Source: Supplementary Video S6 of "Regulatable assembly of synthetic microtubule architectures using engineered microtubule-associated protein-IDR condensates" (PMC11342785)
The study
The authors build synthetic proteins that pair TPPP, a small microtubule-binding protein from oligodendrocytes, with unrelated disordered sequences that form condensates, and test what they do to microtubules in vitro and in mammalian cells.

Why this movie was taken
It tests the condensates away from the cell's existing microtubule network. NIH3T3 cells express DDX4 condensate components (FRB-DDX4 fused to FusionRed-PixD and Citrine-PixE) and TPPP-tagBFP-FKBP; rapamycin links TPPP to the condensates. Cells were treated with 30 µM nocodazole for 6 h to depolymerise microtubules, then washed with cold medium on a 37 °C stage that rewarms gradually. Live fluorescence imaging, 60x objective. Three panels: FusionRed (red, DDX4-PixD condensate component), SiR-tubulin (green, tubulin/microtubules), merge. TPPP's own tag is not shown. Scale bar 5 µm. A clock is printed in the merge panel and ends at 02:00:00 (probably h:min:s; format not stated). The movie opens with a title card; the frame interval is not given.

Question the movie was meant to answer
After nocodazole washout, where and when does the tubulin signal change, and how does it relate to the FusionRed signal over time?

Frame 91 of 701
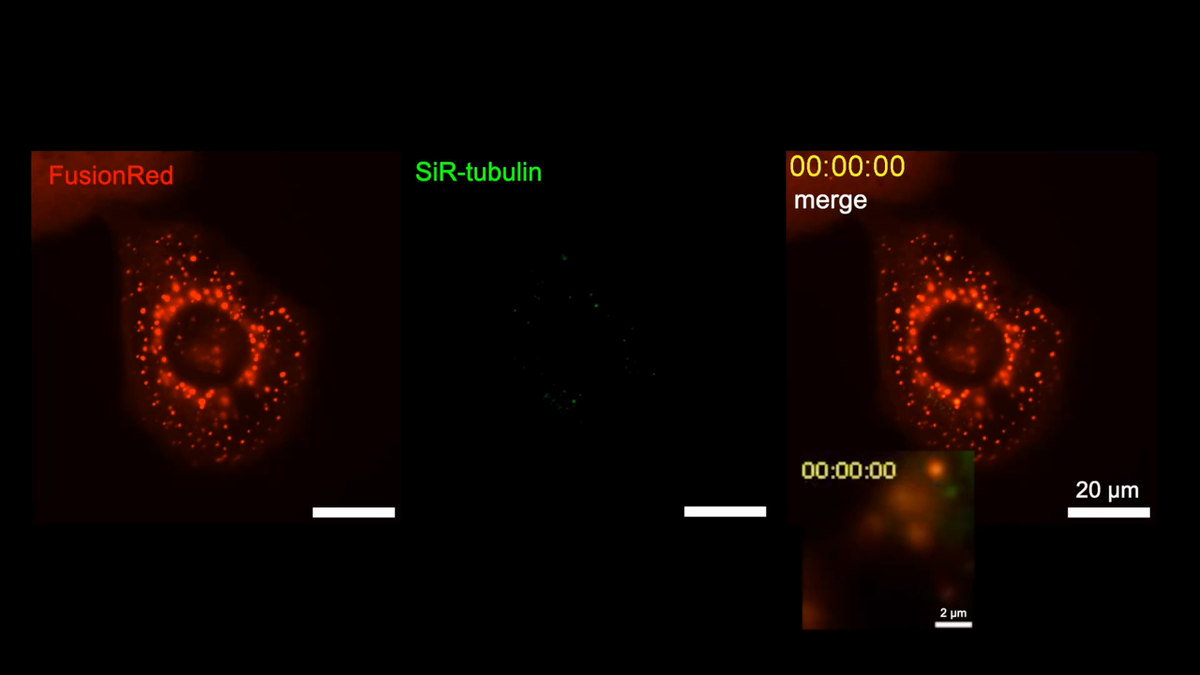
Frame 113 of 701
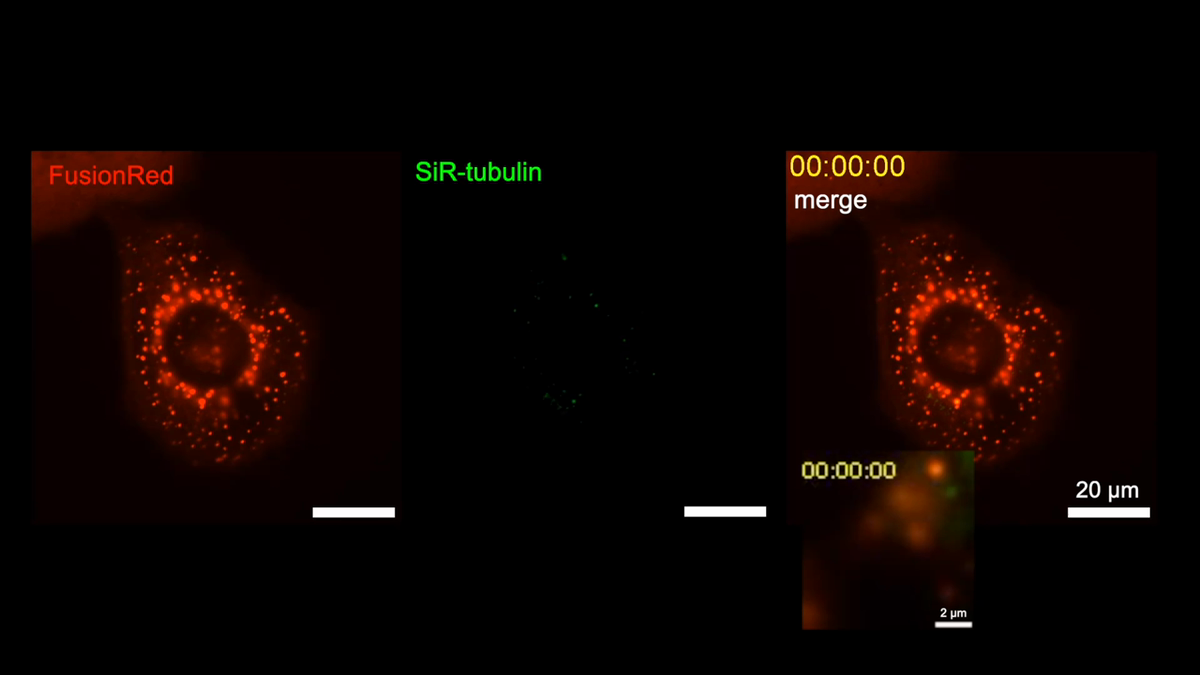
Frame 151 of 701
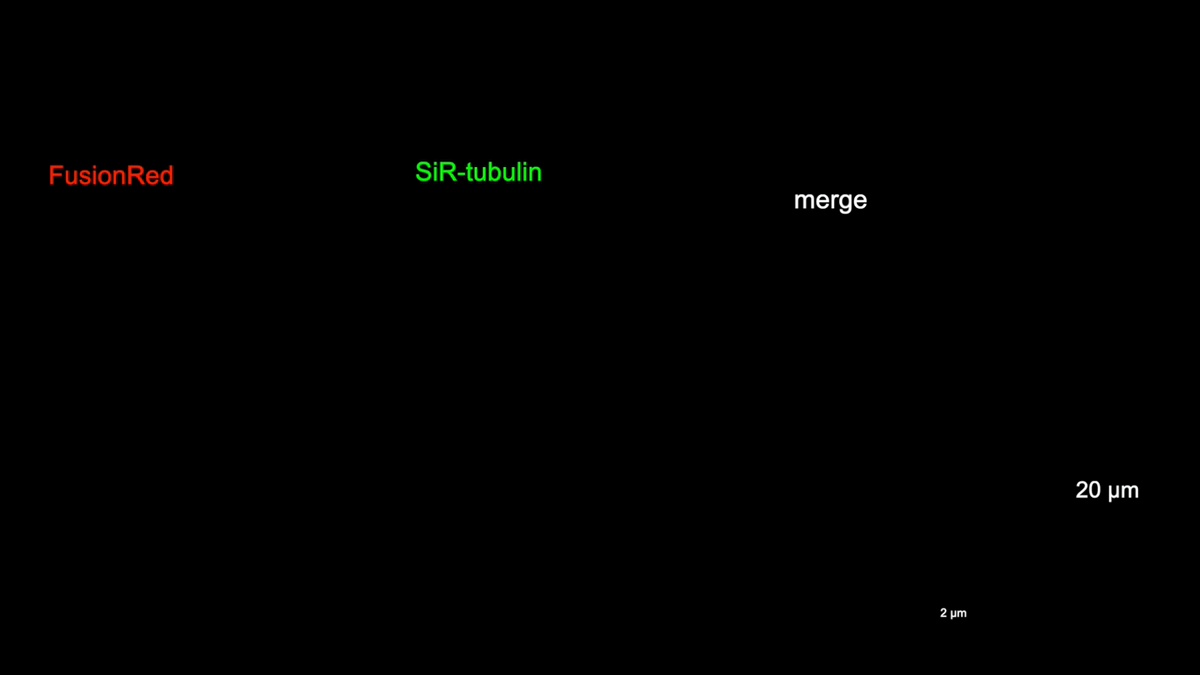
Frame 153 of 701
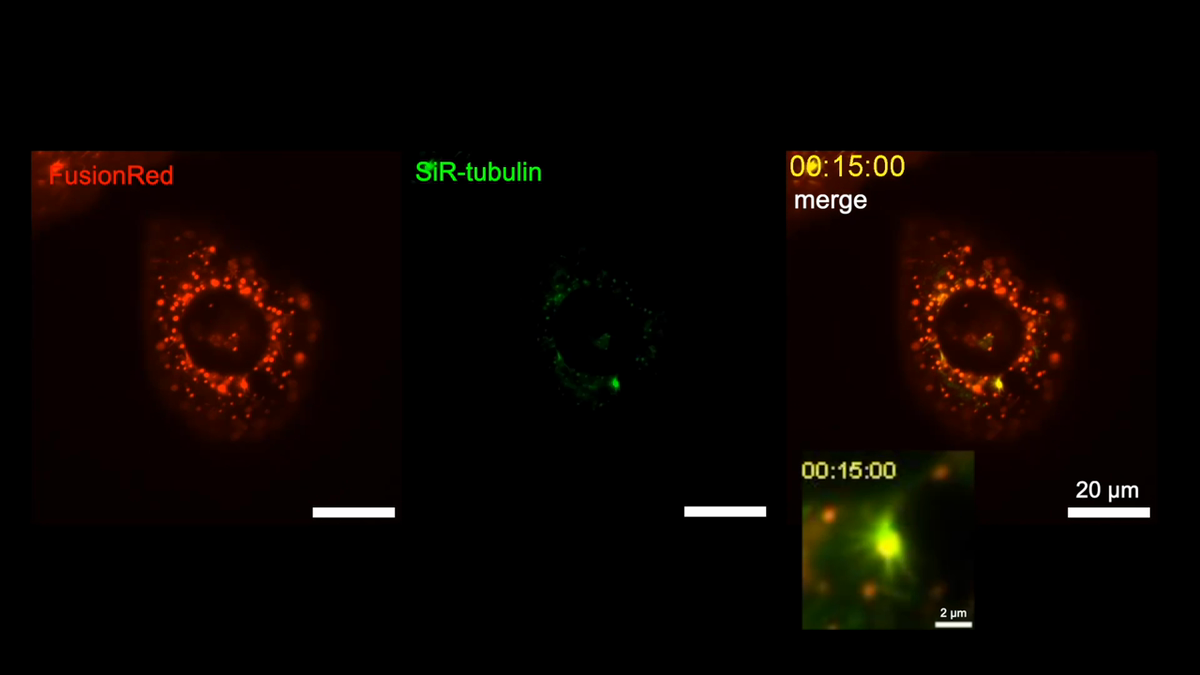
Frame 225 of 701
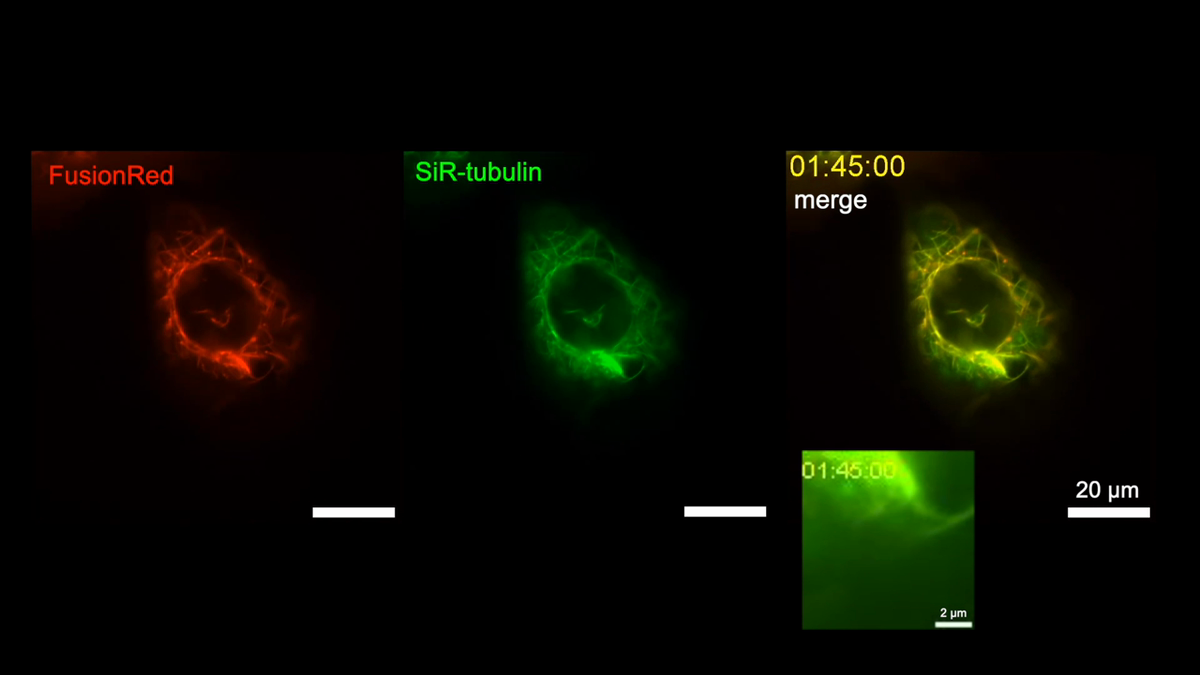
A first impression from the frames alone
One condensate site among dozens makes clear rays, so condensates are not equivalent organisers. Seen: at clock zero the site that later forms the aster holds a hazy patch of condensate material with no bright tubulin focus. By 00:15 it is a bright aster containing both SiR-tubulin and DDX4-PixD, while surrounding droplets gain at most small tubulin signals without comparable rays. Inference: either one condensate met the recovering centrosome or a Golgi fragment, or outgrowth needs a threshold in condensate size, TPPP load or local tubulin that few droplets pass. In a winner-takes-most case, early polymer at one site would draw tubulin and TPPP away from the others.

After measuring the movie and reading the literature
One bright microtubule star, possibly at the centrosome
In the one whole cell shown, after a microtubule-dissolving drug is washed out, one of 111 detected droplet sites makes a bright microtubule star beside the nucleus; its cause was not tested, but the cell's ordinary organiser, the centrosome, is the likeliest reason.

The cause of this aster cannot be tested here: no centrosome marker, TPPP image or washout without the circuit was found. What can be tested is whether one site stands out.

It does, in 1 of 1 whole cell. At 15 min, 1 of 111 detected droplet sites, adjoining the nucleus, carries three times the tubulin of the next (7287 against 2474 a.u.), with rays in the inset. Four droplets with 80-97% of its FusionRed carry at least 7-fold less tubulin; a fifth, at 79%, carries 2.9-fold less. The aster is itself first in FusionRed, and saturation makes that comparison approximate. At time zero a hazy droplet at the registered site ranked 34th of 154. Its missing tubulin is display clipping.

The contrast is narrower than first stated. Tubulin is raised at droplets generally and follows their FusionRed (rho 0.63). Filaments lie elsewhere even at 15 min, and by 30 min two other sites exceed 60% of the aster. My ray counter failed at the visible aster, so 'only one makes rays' remains a visual judgement. Each time point is a single still.

Winner-takes-most is not supported: tubulin rises at 95-100% of other droplets at every distance, and the aster's displayed share falls from 21% to 9% by 30 min. Against that, red-droplet survival was lower within 90 px (0.32-0.40) than beyond (0.57), using crude matching.

The likeliest cause, about 65%, is the centrosome. In NIH3T3 cells without this circuit, washout gives a juxtanuclear radial cluster, read as an active centrosome, in 270 of 350 cells. Condensate could then coat those microtubules, as it spreads on existing ones in Movie S4. Evidence against is substantial: the same study found only diffuse growth in 80 of 350 cells, calls the centrosome's role negligible and used a milder drug treatment. A droplet threshold remains possible (about 22%).

The second field shows several smaller stars beside bare droplets, hinting at unequal droplets away from the nucleus. But plain 3T3 cells also form peripheral asters, in 65 of 115 cells.

The source paper boxes and enlarges this aster in Supplementary Fig. 6 and credits droplets, writing of 'many' hubs; it does not, in the passages read, discuss the inequality. The result is mainly a caution: this showcase aster may be ordinary regrowth. Pericentrin staining, centrinone and a no-rapamycin washout would decide it.

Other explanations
1. Intrinsic droplet threshold (size, TPPP load or captured gamma-tubulin), about 22%. FOR: aster first in FusionRed; rho 0.63; several edge stars beside bare droplets in cell 2; MAP65 droplets give more projections when larger (PMC10367440). AGAINST: four nearly as red droplets have little tubulin, though saturation weakens this; plain 3T3 cells form peripheral asters in 65 of 115 cells, so cell-2 stars do not prove droplet nucleation. TPPP not imaged.
2. Golgi fragment at the droplet, about 5%. FOR: TPPP is linked to Golgi outposts. AGAINST: nocodazole disperses Golgi, and peripheral 3T3 asters did not colocalise with it. No Golgi marker here.
3. Winner-takes-most depletion, about 5%. FOR: 21% of displayed tubulin at the site at 15 min; apparent red-droplet survival to 30 min is lower in the three nearer bins (0.40, 0.39, 0.32) than beyond 90 px (0.57). AGAINST: the share falls to 9% at 30 min and about 4% by frame 223; tubulin rises at 95-100% of other droplets in every bin, 20.5 within 35 px and 15-16 beyond. Clipping and crude matching weaken both sides.
4. Imaging artefact (focus, chance overlap), about 3%. The aster persists at 30 min in both channels and in Supplementary Fig. 6b.

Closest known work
Nearest: PMC6698575 (passages opened). Same: NIH3T3, nocodazole washout, one juxtanuclear radial cluster in 270 of 350 cells, peripheral asters in 65 of 115. Differs: no TPPP or condensates, lower and shorter drug dose; its authors minimise the centrosome's contribution. Left as new: only that in one TPPP-DDX4 cell, droplets of similar FusionRed differ 7-fold or more in tubulin at 15 min.
PMC10367440 (passages opened): MAP65 condensates grow asters, projections rise with droplet size; purified proteins.
PMC9239687 (passages opened): CAMSAP2-tubulin condensates form asters in vitro; in HeLa, CAMSAP2 condensates precede polymerisation after nocodazole. Different protein, no engineered droplets.
PMC6959270 (search abstract only): TPX2-tubulin co-condensates mediate nucleation. PMC7214773 (TPPP at Golgi outposts): seen only as a citation, not opened.

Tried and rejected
Tubulin depletion around the winner: all distance bins gain; red-droplet survival is lower within 90 px than beyond, which leans the other way but rests on crude matching. Pure FusionRed size threshold: four near-equal droplets carry little tubulin, but the aster is still first and saturation limits the test. Automatic ray counting in cell 1: failed at the visible aster and gave 2 at four other sites, so unused. Time-zero tubulin of zero: display clipping, not absence.

